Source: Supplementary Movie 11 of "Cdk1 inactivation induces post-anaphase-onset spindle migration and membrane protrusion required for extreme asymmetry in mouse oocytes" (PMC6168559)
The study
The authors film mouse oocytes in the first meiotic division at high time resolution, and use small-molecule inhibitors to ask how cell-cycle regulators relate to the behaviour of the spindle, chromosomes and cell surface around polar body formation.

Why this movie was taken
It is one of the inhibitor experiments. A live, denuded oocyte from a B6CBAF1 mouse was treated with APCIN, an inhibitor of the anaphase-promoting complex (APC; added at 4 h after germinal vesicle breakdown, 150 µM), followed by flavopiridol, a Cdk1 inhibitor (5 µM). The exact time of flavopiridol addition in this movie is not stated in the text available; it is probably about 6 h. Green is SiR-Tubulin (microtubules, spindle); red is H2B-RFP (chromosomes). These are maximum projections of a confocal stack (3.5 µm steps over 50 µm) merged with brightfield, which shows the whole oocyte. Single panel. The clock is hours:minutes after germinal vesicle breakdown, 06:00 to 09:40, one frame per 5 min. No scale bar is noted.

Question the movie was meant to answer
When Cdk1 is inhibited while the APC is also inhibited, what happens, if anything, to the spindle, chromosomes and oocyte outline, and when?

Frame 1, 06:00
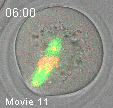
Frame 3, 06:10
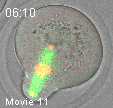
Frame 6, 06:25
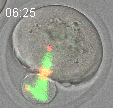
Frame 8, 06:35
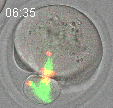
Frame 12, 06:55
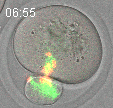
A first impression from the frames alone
One pair-like set of chromosomes moves poleward while the main mass stays whole. At 06:00 the deep H2B spot lies inside its half-spindle with tubulin beyond it. By 06:10-06:15 it sits at the tip, and its distance from the main mass has grown by roughly two fifths by eye. The cortical spot also moves somewhat further from the mass, yet total spindle length barely changes. The deep spot is almost stationary in the oocyte while the spindle slides outward, so part of this is the pole shrinking onto it. The notes treat the spots only as unaligned chromosomes. One alternative is that they are the two homologues of one bivalent that lost its linkage before, or just as, Cdk1 fell. They could also be a pair of univalents. That would make a single pair an early reporter of local separase leak or weak cohesion. Projection and the lack of pre-06:00 frames leave this open.

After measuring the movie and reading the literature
Stray chromosomes already near poles as Cdk1 falls
In one mouse egg given two cell-cycle blockers, two stray chromosome bodies already lie far from the main group when filming starts; over ten minutes one comes to sit at the inner spindle tip while the other simply rides its own pole, so nothing shows that they are a separating pair.

The tests that would settle identity (frames before 06:00, 3D stacks, kinetochore or FISH labels) cannot be run on this movie. What follows rests on one oocyte.

During meiosis I, paired homologues (bivalents) sit mid-spindle until separase cuts the cohesin linking them. Here APC was blocked to preserve securin, and Cdk1 then inhibited. The first reader saw two small chromosome bodies, one on each side of the main mass, moving poleward, and suggested they might be one prematurely parted pair.

The bodies are real. The deep one starts 15.9 px from the mass with 10.7 px of tubulin beyond it; by 06:10 it is 24.2 px away and at the tubulin tip. This is stable to threshold and is not drift. Spindle length hardly changes.

The motion is not that of a pair: 1 of 2 bodies moves relative to its pole. The cortical body is about 2.5 px from its pole at 06:00 and remains there; its extra distance from the mass reflects a longer cortical half-spindle. In the oocyte frame the deep body moves under 1 px net along the axis by 06:10 while the mass moves 7.7 px outward. Active poleward transport that cancels sliding is possible but not shown. From 06:25 the body follows the retracting tip.

The bodies are already about 33 um apart in the first frame, and flavopiridol was present from 6 h. A separase leak is disfavoured: APCIN holds securin and securin alone restrains separase in mouse MI. Against my reading, the mass looks two-lobed by about 06:35-06:40 and later disperses, and I cannot identify those later bodies. Prior univalents remain possible, though none were found in young oocytes in the nearest study. Dispersed chromatin covers 353 px; random overlap predicts 342 for 20 spot-sized bodies and 561 for 40. This favours bivalents, unless clustering hides more.

No other movie (0 of 5) shows two flanking bodies. Movie 19 (1 of 5), flavopiridol before proteolysis, has a cluster at one pole only. Movies 9, 10 and 12 have no stray body. The source shows this oocyte in Fig. 2g and reports non-separation and trapping; I found no comment on the polar bodies.

Best reading: two chromosomes already off the plate before filming, probably unaligned bivalents. Loss of Cdk1-dependent anti-poleward force, known from mitosis, is an untested possible cause of the deep one's settling. A homologue pair reporting a separase leak is not supported.

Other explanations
1. Two homologues of one bivalent parted before filming (univalents), about 20%. For: exactly two similar bodies, one per half-spindle, nearly in line (3-10 degrees off straight, frames 1-4), and 0 of 5 other movies has this pattern. Against: 0/167 young BDF1 oocytes had segregation errors and no young oocyte had univalents in PMC4507009, where univalents were frequently bioriented on the plate (different drug-free conditions); size estimate nearer 20 bodies. It would be a pre-existing state, not one timed by Cdk1.
2. Separase leak as Cdk1 fell, about 3%. Against: the bodies are already about 33 um apart in frame 1; APCIN keeps securin from falling (Supp. Fig. 6; group data with APCIN from 2 h, not this oocyte); securin alone suffices to restrain separase in mouse MI (PMC12017502). For: the mass does disperse later, which is not explained here.
3. Deep chromosome unattached and left behind by the sliding spindle: compatible with frames 1-5 and kept as a sub-option of the best explanation. From frame 6 to 10 it moves cortexward (y 47.7 to 55.9) with the retracting tip, so a link by then is likely.
4. Artefact, under 5%: drift and threshold were tested and excluded; foreshortening in projection is not excluded.

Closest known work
Nearest: PMC4507009 (passages opened): tracks bivalents hyperstretching (>12 um) and separating into univalents in aged mouse oocytes, with 3D kinetochore tracking and no drugs. Left as new here: only polar placement of one stray body in one oocyte during Cdk1 inhibition with APC blocked; its identity is unknown. PMC12017502 (passages opened): securin or cyclin B1-CDK1 alone restrains separase in mouse MI. PMC9302971 (passages opened): CDK1-dependent KIF22 polar ejection force is switched off in anaphase; somatic cells. PMC3969274 (passages opened): Cdk1 inhibition in mouse oocytes causes Cdc20-dependent securin loss; polar chromosomes not in passages read. PMC3220673 (passages opened): univalents and checkpoint escape in mouse MI. PMC6168559: source (passages opened).

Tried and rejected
H2B intensity to tell bivalent from homologue: rejected, red saturated in about 75-87% of chromatin pixels. The first area comparison used a size window that partly fixed its own answer; rerun without it and with an overlap model, kept as moderate evidence. Drift and threshold artefact: tested and rejected. A symmetric pair moving apart: rejected, 1 of 2 bodies is fixed relative to its pole. Near-linearity of the two spots: not discriminating, expected for any two bodies at opposite ends of a narrow spindle. Shrinkage of the thresholded mass, 285 to 150 px by frame 6, reverses later and was not taken as chromatin loss.

